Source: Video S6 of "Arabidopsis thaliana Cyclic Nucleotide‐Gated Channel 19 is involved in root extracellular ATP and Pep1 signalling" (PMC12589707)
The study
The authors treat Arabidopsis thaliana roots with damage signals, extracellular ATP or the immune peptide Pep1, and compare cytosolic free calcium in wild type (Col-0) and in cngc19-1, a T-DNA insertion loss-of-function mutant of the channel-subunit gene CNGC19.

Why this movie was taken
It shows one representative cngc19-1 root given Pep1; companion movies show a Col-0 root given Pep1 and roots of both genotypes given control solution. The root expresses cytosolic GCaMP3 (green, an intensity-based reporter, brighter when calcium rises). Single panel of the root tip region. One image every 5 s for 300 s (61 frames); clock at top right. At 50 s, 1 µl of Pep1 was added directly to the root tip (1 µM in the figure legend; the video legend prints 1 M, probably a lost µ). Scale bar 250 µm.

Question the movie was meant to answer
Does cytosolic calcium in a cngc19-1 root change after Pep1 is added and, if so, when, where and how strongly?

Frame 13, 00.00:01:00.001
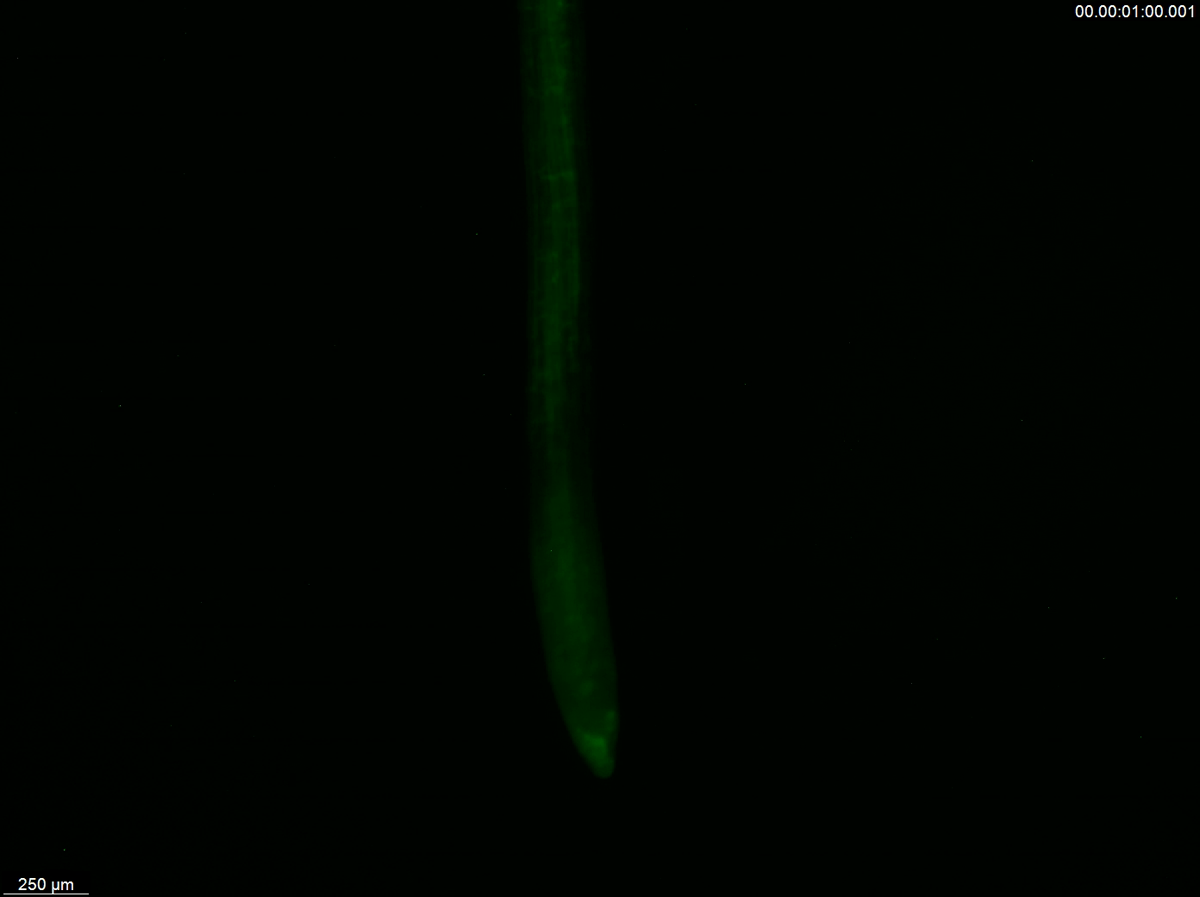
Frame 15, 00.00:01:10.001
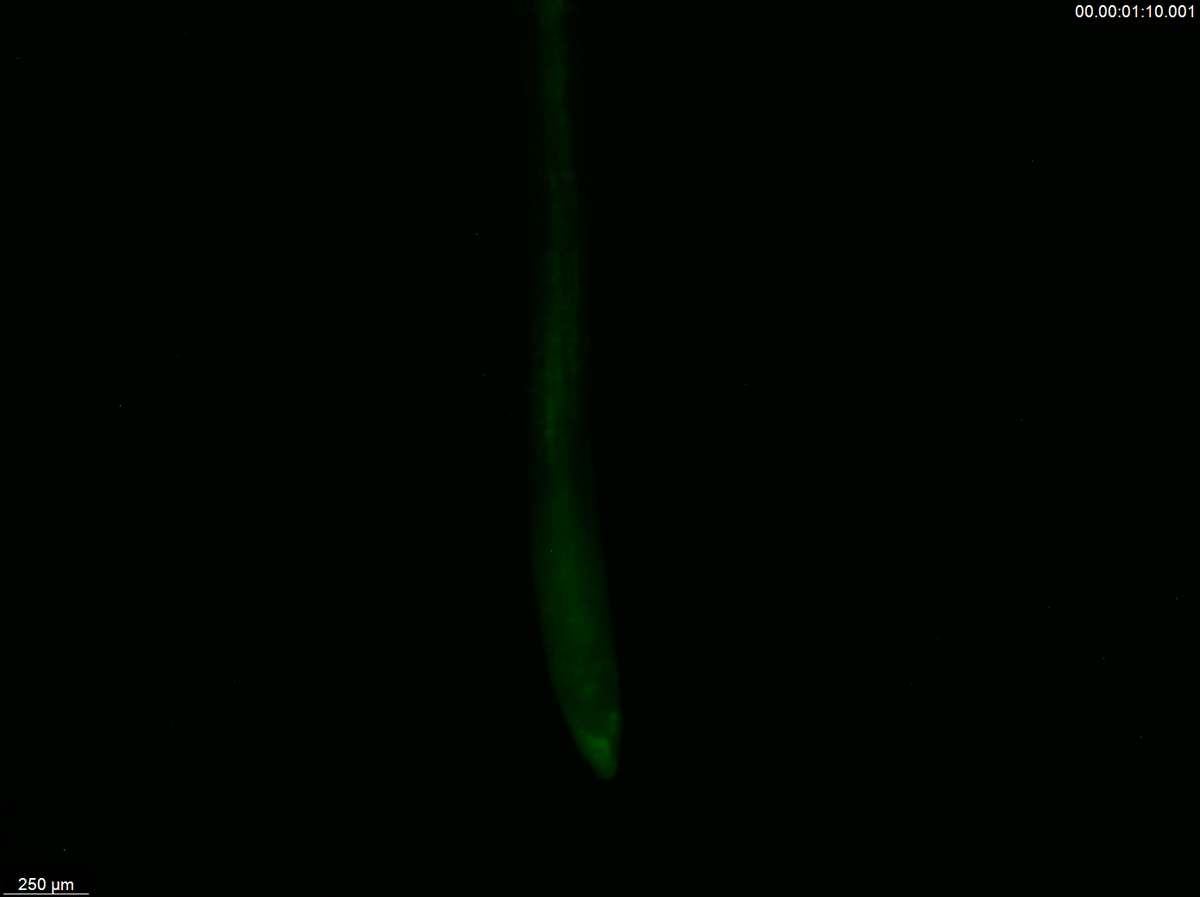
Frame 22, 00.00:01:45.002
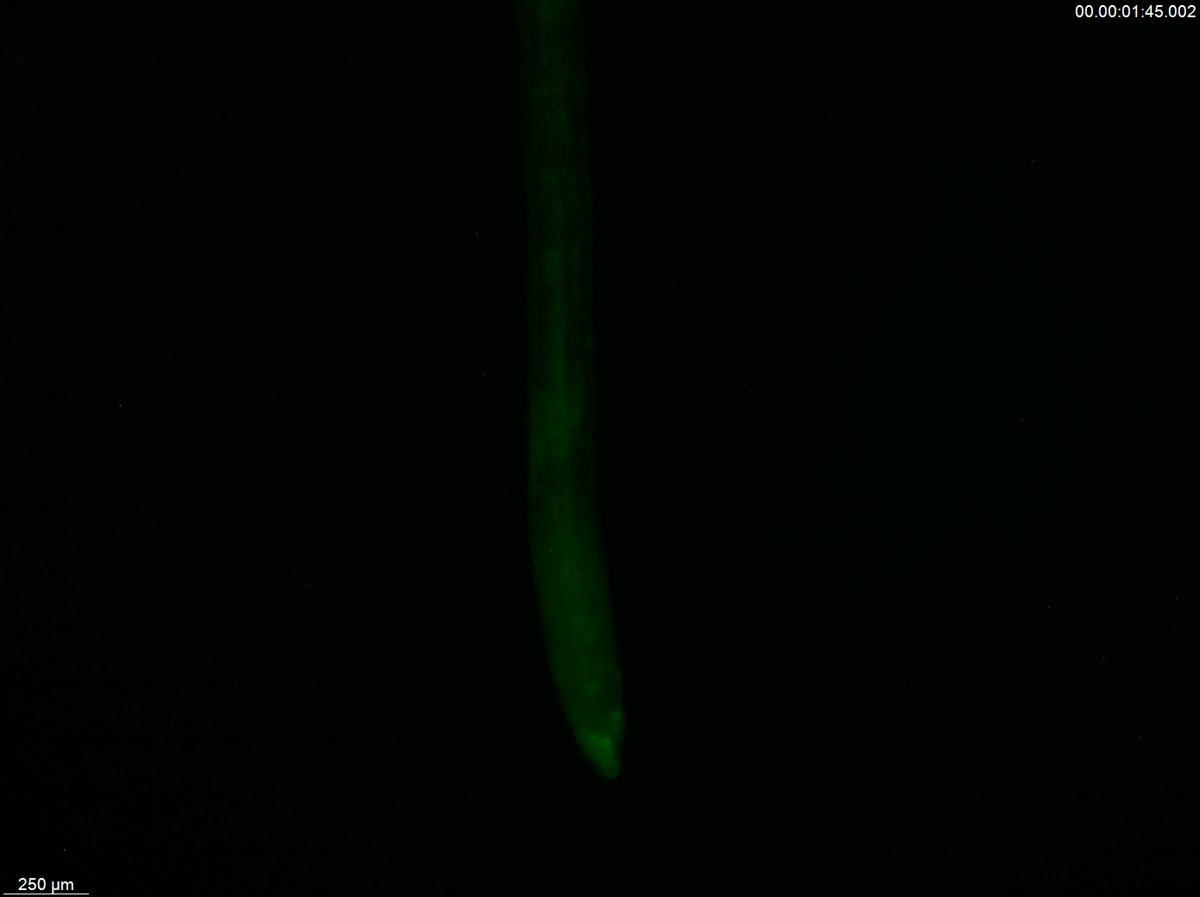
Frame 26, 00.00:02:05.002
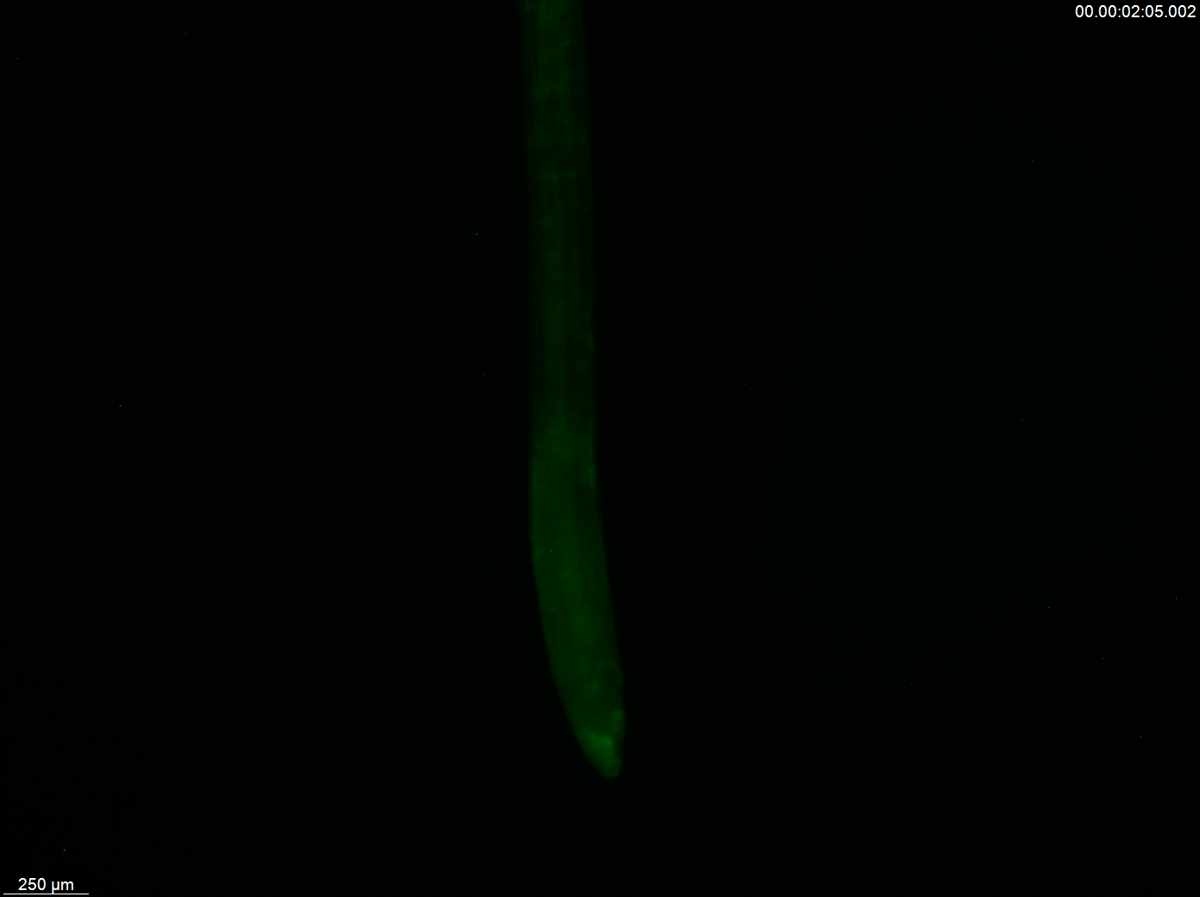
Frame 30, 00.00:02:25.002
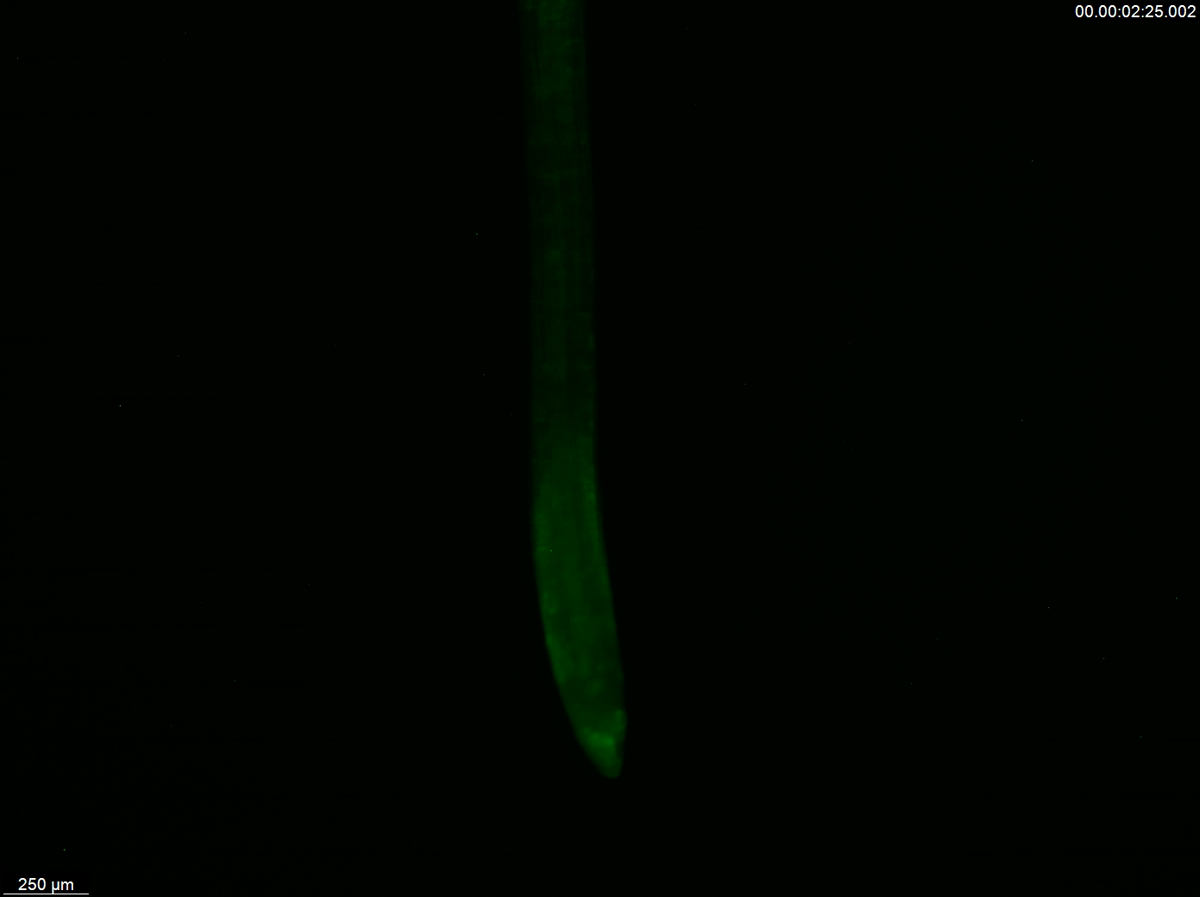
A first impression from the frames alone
One tipward sequence that seems to change speed at developmental borders: fast in older root, slow in the elongating root, nearly joint in the meristem, then cap. Seen in frames: the older root brightens within one or two frames of the drop and fades shootward-first. A band left about 1.2 mm behind the tip then creeps tipward (earlier notes: roughly 7 µm/s). At the upper meristem this gives way to a much faster, almost joint rise by 2:25, and the cap is strongest last, near 3:25 to 3:35. The trailing edge of the signal also keeps moving tipward. The drop was placed at the tip, so diffusion of peptide from there predicts the opposite order. Inference: this could be a relay only in the elongating root, or a phase wave in which each cell's lag depends on its developmental age without cells signalling to each other. The notes say a Col-0 root given Pep1 shares the order, and a cngc19-1 root given dilute NaCl shares its early part, so the order probably needs neither CNGC19 nor, at first, Pep1.

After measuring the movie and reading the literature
Calcium band creeps tipward despite drop at tip
In 3 of 6 root movies examined, after a drop was placed on an Arabidopsis root tip, calcium rose almost at once in the older root and then a band crept toward the tip through the elongating root at about 6 to 10 micrometres per second; whether cells pass it on is untested.

No test here separates a relay between cells from position-dependent lags: nothing was cut or blocked, wetting was not imaged, and each condition is one root. What follows is seen unless marked inferred.

In this cngc19-1 root, a drop placed on the tip is answered from the shootward end. The older root, 1.26-2.11 mm behind the tip, brightens at 54-58 s and peaks within one or two frames. A band then creeps tipward, its crest moving from 1.12 mm at 100 s to 0.55 mm at 180 s, 7.1 µm/s; onset gives 7.2 µm/s and the trailing edge 6.3 µm/s. The meristem next rises at 141-152 s with no resolved order, and the cap peaks last, at 220 s. A global-peak fit gives only 3.7 µm/s, probably because of late second maxima. Landmarks are mostly still while the band moves, though one drifts 7 px, and no sharpness ridge follows the band; a focus artefact is unlikely.

The band occurs in 3 of 6 movies: also in Col-0 with Pep1 and in cngc19-1 with NaCl, where it dies near 0.55 mm. It is absent from both half-MS controls and from Col-0 with ATP. The controls have different optics after the drop, and one moves and changes weakly, so they do not settle whether a drop alone suffices. In these single roots the band can therefore occur in the mutant and without Pep1, though it is weaker in the mutant Pep1 root.

The reader's change of speed at the meristem does not generalise. In Col-0 with Pep1 the meristem crest continues tipward at about 4.7 µm/s, and 0.48 mm peaks at 115 s, before 0.62-0.69 mm at 125 s. So joint rise holds in 1 of 2 Pep1 roots, and a separate meristem focus in 1 of 2. The late cap holds in 2 of 2. With NaCl the faint meristem onset runs shootward.

I infer wetting plus zone-dependent lags and a separate apical response (0.45); a relay is nearly as likely (0.35).

The paper's text does not discuss this order. Its Fig. S5 legend, 15-17 roots, puts Pep1 peaks at 2.5 mm (60, 115 s) before the apex (70, 135 s), with a late apical peak at 255 s. The S5 images, which show this root, could not be displayed. Allan 2023 already reports tipward waves at 6.8 µm/s after salt at the shootward end, but shootward waves after tip treatment; earlier ATP work from this laboratory is apex-first. What remains new is tipward order after a tip drop of peptide: a new case of a known kind, on few roots.

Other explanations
1. Cell-to-cell relay in the elongation zone (about 0.35). For: crest and trailing edge at similar speed (7.1 and 6.3 µm/s), 3 roots, published waves of 4-14 µm/s that are slower than the solution front. Against: meristem focus ahead of the band in 1 of 2 Pep1 roots. Needs a block or cut; not possible here.
2. Spreading liquid, peptide or surface solute (about 0.15). For: wetting was not imaged. Against: a drop at the tip predicts tip-first order, unless the film closes from behind.
3. Touch or osmotic shock starting the early phase (about 0.5 for that phase; compatible with 1 and the main account). For: band present with 0.6 mM NaCl; root shifted 10-30 px. Against: 0 of 2 half-MS controls show it, although these may have wetted differently.
4. Focus or registration artefact for the band (about 0.05). Against: displacement is almost over 80-100 s before the band ends; no moving sharpness ridge. For: residual drift of 7 px at 0.79 mm and an intensity-only reporter.

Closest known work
Nearest: PMC9871814 (Allan 2023, passages read). GCaMP3 roots in a chip: NaCl at the differentiation zone gives a tipward wave of 6.8 µm/s, PEG 11.6 µm/s; tip application gives a SHOOTWARD wave, 5.9 µm/s. Same: slow tipward movement at nearly the same speed. Left as new: tipward order after a drop placed at the tip, with a peptide or very dilute salt, and a late cap phase.
PMC10286661 (Matthus 2022, passages read): same laboratory and reporter, eATP; apex first, sub-apex about 50 s later; control solution gives little change. Opposite order.
PMC6943698 (passages read): an apical eATP rise can drive a sub-apical one; opposite direction.
PMC5626561 (passages read): Pep1 gene reporters by root zone; no calcium order found in those passages.
PMC8712724, PMC7570281: search openings only. The search covers open papers only.

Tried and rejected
Focus or drift as cause of the band. Tip-out diffusion (wrong order). One unbroken tipward sequence (broken in Col-0 Pep1 and in weak NaCl meristem). A general switch to a joint meristem (1 of 2 Pep1 roots only; my first draft wrongly said both). A measurable speed in the older root (below frame rate). Drop alone in half MS: no band (elongation-zone amplitude 0.01), but the cngc19-1 control is not silent: the root moves, the midline meristem changes by 0.45 and the older midline by 0.18 with a weak tipward slope (-29 s/mm, r=-0.90), and the Col-0 control has a dark ring near the tip. Left-flank values in the Col-0 control's older root (5 points, amplitude 1.29) look like edge-tracking failure. Tracking lost lock in other movies, so strain was not estimated.

